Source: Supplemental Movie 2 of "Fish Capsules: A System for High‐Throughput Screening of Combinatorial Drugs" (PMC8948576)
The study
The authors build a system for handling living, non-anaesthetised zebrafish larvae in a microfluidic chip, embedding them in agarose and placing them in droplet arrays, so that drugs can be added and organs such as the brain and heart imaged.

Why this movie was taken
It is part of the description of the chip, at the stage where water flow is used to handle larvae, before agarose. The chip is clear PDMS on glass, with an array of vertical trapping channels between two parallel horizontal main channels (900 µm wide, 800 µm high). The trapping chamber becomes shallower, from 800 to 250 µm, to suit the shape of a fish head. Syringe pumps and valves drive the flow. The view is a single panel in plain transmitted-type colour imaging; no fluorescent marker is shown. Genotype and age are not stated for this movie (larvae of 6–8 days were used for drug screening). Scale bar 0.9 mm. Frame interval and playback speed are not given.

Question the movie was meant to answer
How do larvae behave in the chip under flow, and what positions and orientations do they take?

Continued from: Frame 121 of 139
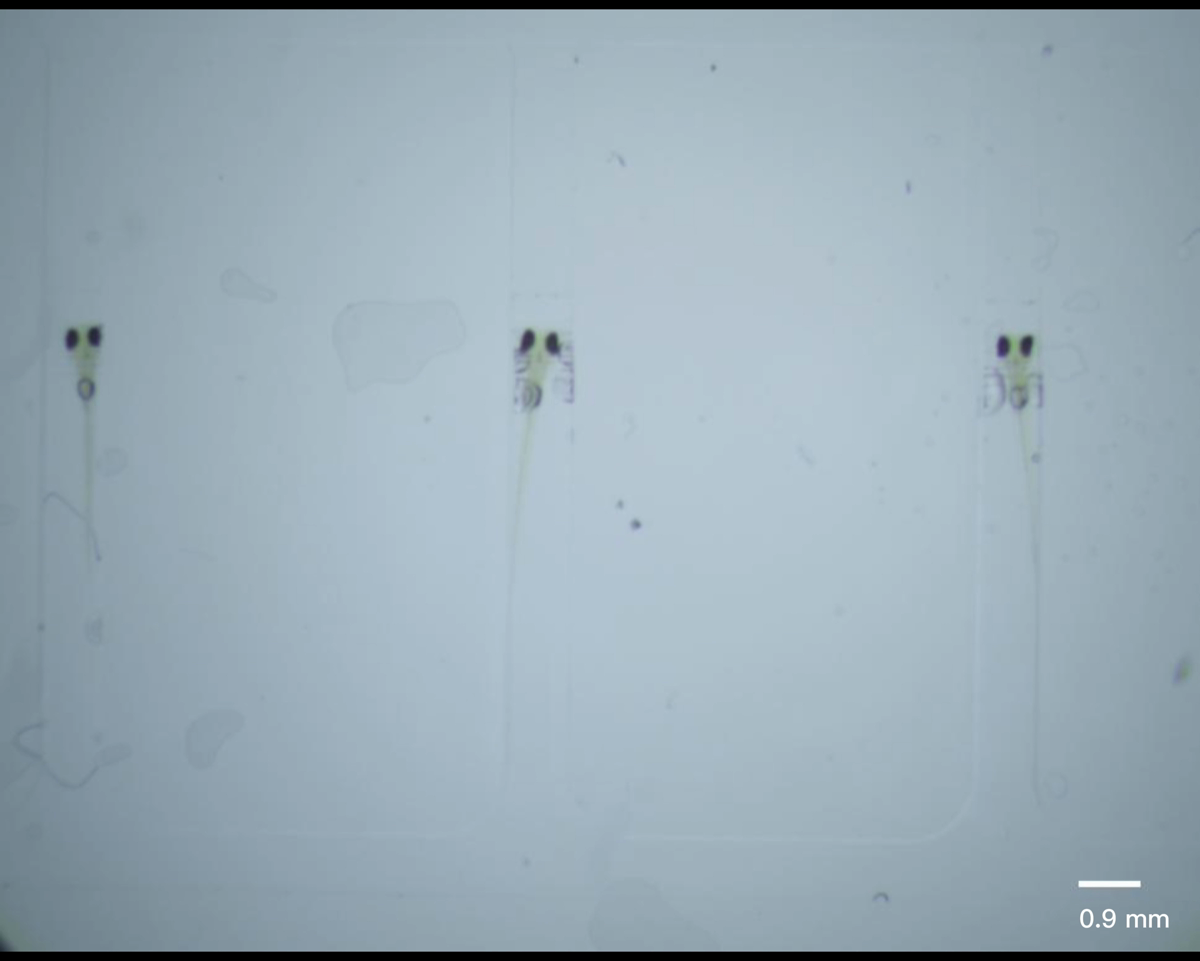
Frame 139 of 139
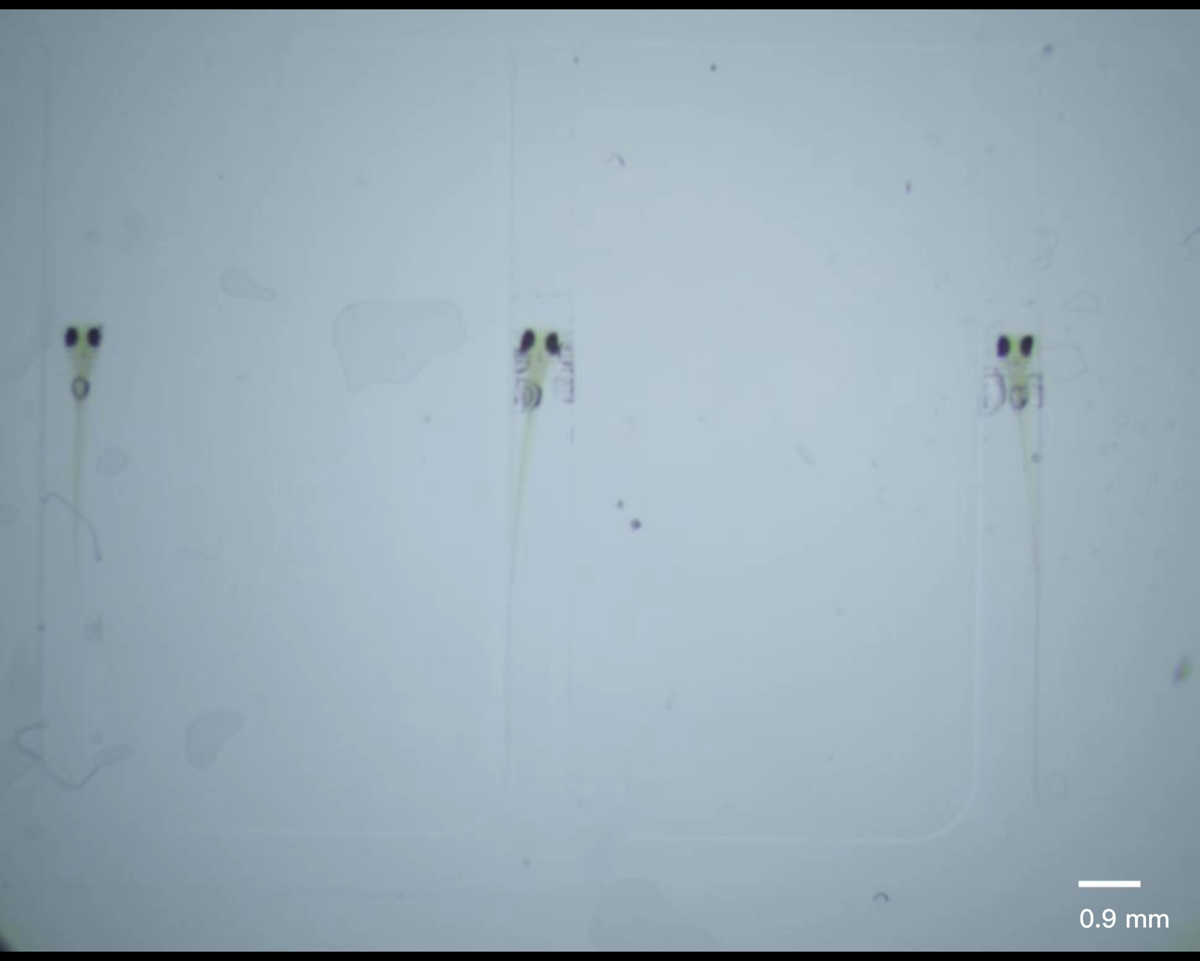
The third larva pivots slowly about its held head, and the movement is still gathering pace at the last frame, most likely because gentle flow or low, one-sided muscle tone moves its free trunk and tail. Its eyes stay in place while the swim bladder shifts under 0.1 mm and the visible tail about 0.2 mm to the same side, a turn of roughly 6°; most of it comes in the last eight frames. Trunk and tail move together, without a tail wave or C-bend, so struggling is unlikely. This smaller version of the first larva's pivot occurs with no new trap filling, so that trigger is not required. The other two larvae do not visibly move.

All three larvae entered and stopped head first, so flow and channel shape apparently favour this orientation, though three animals are few. The distance between the third larva's eyes stays near its widest, so the earlier roll has not returned. Paired eyes exclude side-lying but cannot alone tell back-up from belly-up. The quiet bodies suggest tolerance of capture, but heartbeat is not resolved, so the frames do not establish their health.

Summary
Flow, channel shape and larval anatomy together sort unanaesthetised zebrafish larvae one per trap. Water most likely carries each larva, the stiff head leads the turn and the flexible tail follows, and the narrowing chamber probably stops the broad head. Recording intervals are unknown, so times are frame numbers.

No larva is present at frame 1. The first appears at frame 9, turns into a channel and reaches its final depth at frame 25. The second appears at frame 22, passes that occupied channel, slips backward about 1.2 mm without turning round (frames 33–36) and again about 0.6 mm (frames 37–38). It then turns into the next channel by frame 45 and stops at nearly the same depth at frame 62. As it lodges, the first larva's tail swings across its channel, and its trunk follows, mostly between frames 65 and 66. A third appears at frame 75 and rolls by roughly 50° beside the first occupied mouth. It passes both occupied channels, rights itself by about frame 92, slips backward about 1 mm at frame 98 and lodges in a third channel at frame 115. It is pivoting slightly when the movie ends.

Once an animal is lodged, its channel probably draws less water, sending the next larva onward. No escape C-bend or sustained tail beating appears, although brief swim bouts could fall between frames.

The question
The movie answers partly. All three larvae travel and enter head first, end one per channel with heads at similar depth, and lie nearly along the channel with small final tilts (frames 25, 67 and 115–139). They turn about a right angle at the junction, and orientation about the long axis is less fixed: the third larva rolls and recovers in transit (frames 76–92), and the first probably levels slightly in its trap (frames 65–68). Paired eyes exclude side-lying at rest but do not separate back-up from belly-up. After capture they stay quiet apart from the pivots.

Passive transport fits best, particularly the backward slips at frames 33–38 and 98, but active steering is not excluded. Three animals cannot give a capture rate or show how often larvae enter tail first, and the movie shows neither flow speed nor health.

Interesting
1. The larvae travel snout-leading, apparently downstream, and show no visible escape from the inflow or from head contact. In other work larvae orient upstream in a current, and at 5 days can burst away from a suction source using the lateral line (PMC3343021). Confinement, weak cues, habituation, fatigue or flow too strong to resist could explain the difference. Confidence is moderate for the posture and low for the cause, because fast bends could be missed. High-speed imaging with tracer beads, reversed loading, lateral-line ablation and touch tests after release would help.

2. The third larva's roll deepens beside each occupied mouth and eases between and after them (frames 77–92). Local flow may twist the body, and a vestibular reflex that bends the body near the swim bladder can right larvae after a tilt (PMC10006170). Confidence is high for the roll and low for its cause. Side-view imaging, flow mapping and comparison with larvae lacking vestibular function would separate passive from active righting.

3. Held larvae pivot about the head: the first tail-leading, with a rapid trunk swing (frames 62–67), the third slowly, trunk and tail together and still speeding up at the end (frames 121–139). This may be muscle tone or flow pushing the body; the timing of the first pivot with the second capture favours flow. Confidence is high for the movement and low to moderate for its source. Comparing anaesthetised with awake larvae at constant, measured flow would separate these.

